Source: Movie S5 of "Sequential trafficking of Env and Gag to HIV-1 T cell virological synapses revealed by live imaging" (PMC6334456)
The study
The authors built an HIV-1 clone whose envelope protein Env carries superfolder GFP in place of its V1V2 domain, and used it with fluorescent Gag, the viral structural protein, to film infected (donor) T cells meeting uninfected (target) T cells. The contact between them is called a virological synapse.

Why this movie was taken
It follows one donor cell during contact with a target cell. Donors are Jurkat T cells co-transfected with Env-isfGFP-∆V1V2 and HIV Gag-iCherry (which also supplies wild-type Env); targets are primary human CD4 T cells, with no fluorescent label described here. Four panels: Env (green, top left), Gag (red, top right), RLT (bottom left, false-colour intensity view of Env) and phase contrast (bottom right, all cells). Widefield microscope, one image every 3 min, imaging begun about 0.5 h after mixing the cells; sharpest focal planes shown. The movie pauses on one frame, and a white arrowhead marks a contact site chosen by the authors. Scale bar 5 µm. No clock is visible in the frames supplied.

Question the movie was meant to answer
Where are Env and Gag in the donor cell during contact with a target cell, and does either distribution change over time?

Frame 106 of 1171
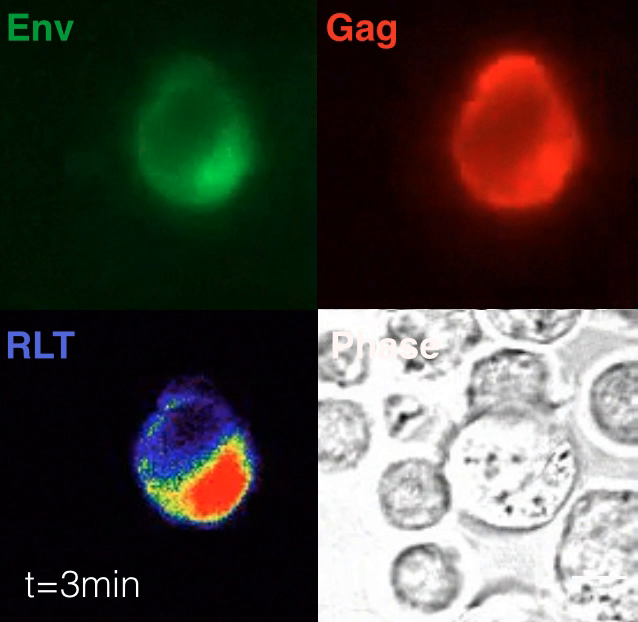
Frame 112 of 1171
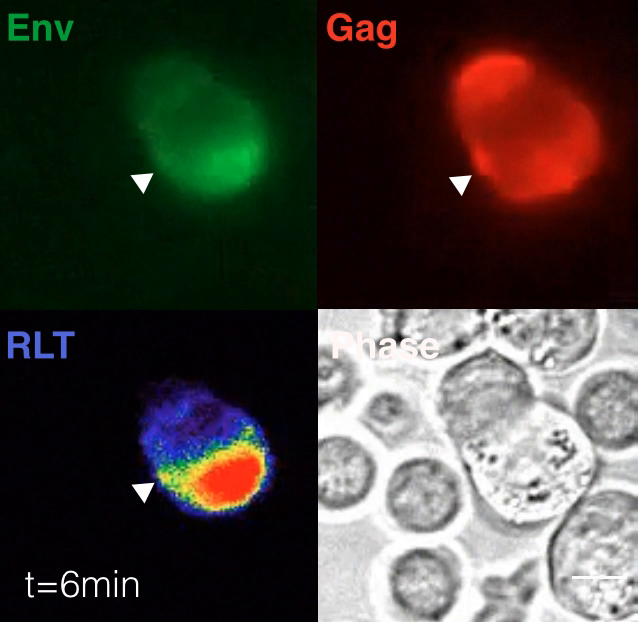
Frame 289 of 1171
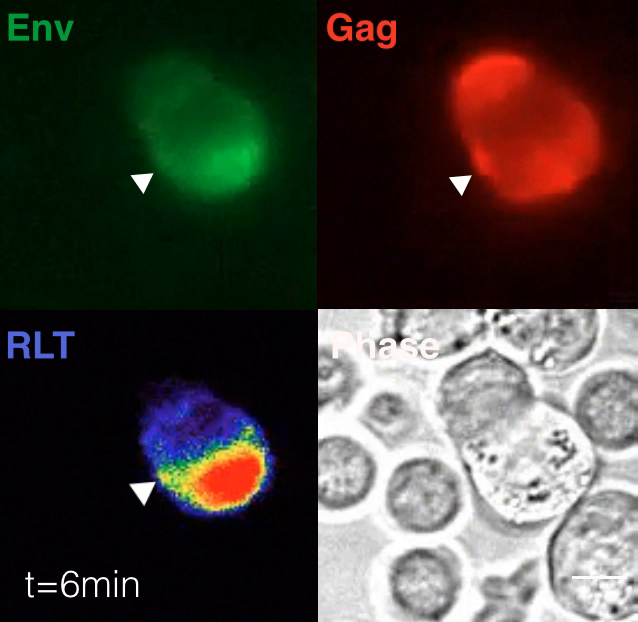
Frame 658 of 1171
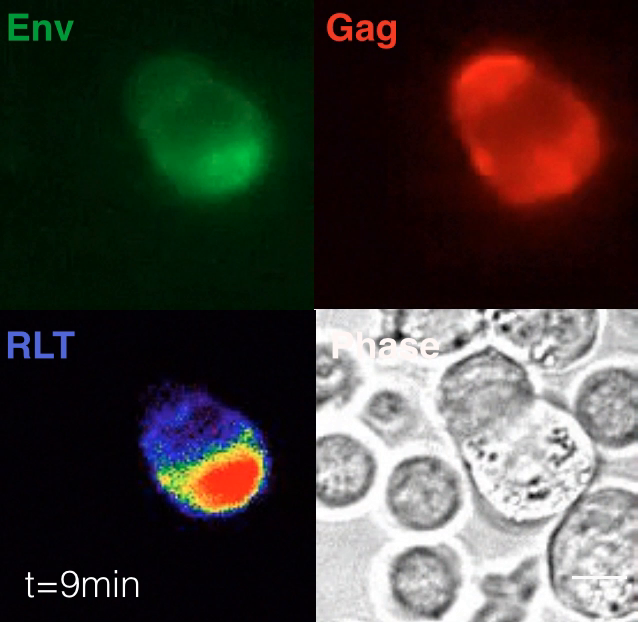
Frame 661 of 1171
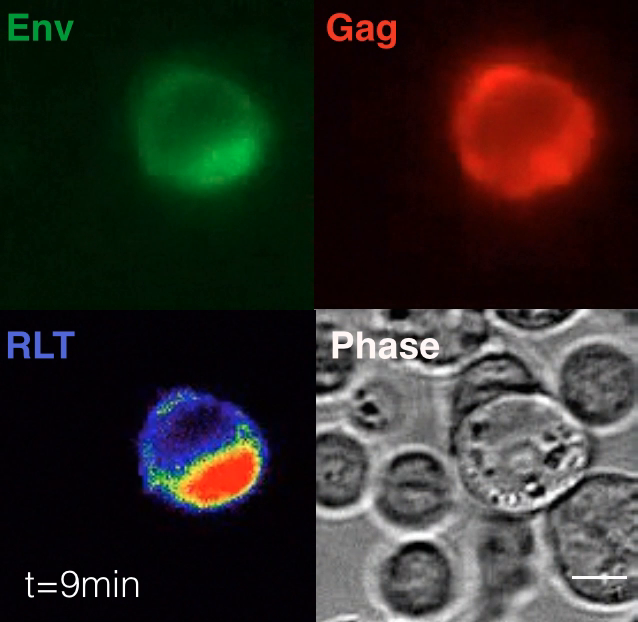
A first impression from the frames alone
Short-lived Gag streak appears at the marked contact at 6 min and is fading at 9 min. Seen: at 6 min Gag forms a short bright streak on the donor edge at the arrowhead, about 40% above the adjacent rim in the earlier notes. A weaker spot remains on the same stretch at 9 min. There is no clear patch at 0-3 min. Known: Gag assembles at the inner plasma membrane and gathers at virological synapses. Inference: a small synaptic assembly site may form and be lost within minutes while the bulk Gag distribution stays unchanged. The authors pause the movie here. A membrane fold or focus shift could mimic it, and frames 112-658 are one held time point, so there are only two independent observations.

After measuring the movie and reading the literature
HIV Gag patch brightens, then fades near target
In one infected T cell, a short streak of the HIV structural protein Gag brightened on the side facing a neighbouring cell at 6 minutes and had mostly gone by 12 minutes, while the published figure skips from 6 to 36 minutes; whether this is real gathering of Gag or a fold or focus change cannot be settled from this movie.

First, the limits. This is one donor cell and one marked site; 2 of 13 time points carry the patch. The movie has no membrane dye, target label or CD4-block control, so what causes the brightening is untested.

When an HIV-producing T cell meets a target, Gag is expected to gather at the contact. The authors stop this movie at 6 min, where a Gag streak sits at their arrowhead, and call it an organised synapse. I asked whether it is real and whether it lasts.

It is real. Gag contrast at the spot is 1.06 at 3 min, 1.42 at 6, 1.26 at 9 and 1.15 at 12 min. It is the strongest rim maximum outside the permanent Gag cap in 21 of 24 analysis settings. It is weaker at 9 than at 6 min in 22 of 24, and low by 12 min in all. It is in the published figure, so it is not compression. The arrowhead inflates some 3-min frames, and these were left out.

What it means is less clear. Gag at 6 min stands further above what Env predicts than at any of 117 rim positions, which favours a local gain of Gag. Against that, Env rises there too, from 1.20 to 1.33, and Gag fails to exceed Env in 7 of 24 settings, all using mean intensity. A fold or focus change therefore stays a close rival.

The tie to the target is weak. A bright band of about 2 um separates the dark cell outlines at 6 and 9 min; they look closer at 12-18 min, as the streak goes. Thin or out-of-plane contact is not excluded.

The paper reports the onset but not the loss. Fig. 6 goes from 6 to 36 min, with the late arrowhead elsewhere on the edge. In the paper's favour, the target-facing side is raised again at 36 min, at 1.24, with Env low. In between it drops below 1 at 21, 27 and 30 min, so continuous growth is not shown in this cell. This does not test the paper's other four events; Fig. S3 could not be opened.

Mobile Gag patches that can disappear near synapses are already described in PMC3185721, and buttons, once formed, hold largely immobile Gag (PMC8781834). In Movie S4 contact Gag stays; fading was seen in 0 of 4 other movies.

My reading: short-lived Gag patch 45%, fold or focus 37%, one synapse moving out of view 15%. A reversible early synapse is possible, about 12%, and would need many contacts with a membrane dye.

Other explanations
1) Edge-on fold or change of focal plane: about 37%. For: Env rises too at 6 min, Gag does not exceed Env in 7 of 24 settings, and the donor changes shape between images. Against: largest Gag excess over Env of 117 rim positions; similar shape at 15 min without it. 
2) One early synapse that rotated or left the plane and is the 36-min bump: about 15%. For: target-facing contrast is 1.24 at 36 min with Env 1.03, as the paper says, and a weak 1.16 at 24 min. Against: target-facing contrast is below 1 at 3 of the 5 points tested between 15 and 36 min or just before (21, 27, 30 min), so no continuous track. 
3) Loss by transfer into the target: about 1%. Fig. 7 shows this within 3 min in another cell. Against: no Gag spot was seen in the target at 9-15 min. 
4) Compression, saturation, arrowhead or splice artefact: about 2%. Against: in the published figure, stable through the hold, arrowhead-free frames.

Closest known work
Nearest: PMC3185721 (opened, review): Gag patches move laterally, may pass through or merge with a growing synapse, patches around formed synapses tend to disappear, and the VS changes shape. Same: Gag patches near contacts that come and go. Differs: those lie beside a growing synapse. Left as new: one example of a marked site, presented as a forming synapse, losing its Gag within minutes. 
PMC6334456 (opened): same cell; reports the onset, not the loss. 
PMC2965768 (opened): Gag patches move and merge at the uropod; stable endpoint. 
PMC8781834 (opened): Gag in an established button is largely immobile by FRAP; a patch lost in minutes does not behave like one. 
PMC4270788 (opened): contact first, Gag later; nothing on loss in the passages read.

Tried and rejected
My earlier statement that Env 'hardly changed' was too strong: it holds for the peak statistic, not for mean intensity. My earlier count 'eight of nine time points from 15 min' was wrong: the fixed sector is at or below the median rim at 7 of 8, and at 1.02 in the other. 
Frames with the arrowhead were rejected because it inflates the 3-min reading to 1.50. 
Circle fits of the target are weak (0.32-0.54); gap widths come from line profiles and eye. 
S4 and S6 kymographs include held and annotated frames, so no rates are given. S1 and S2 not opened.

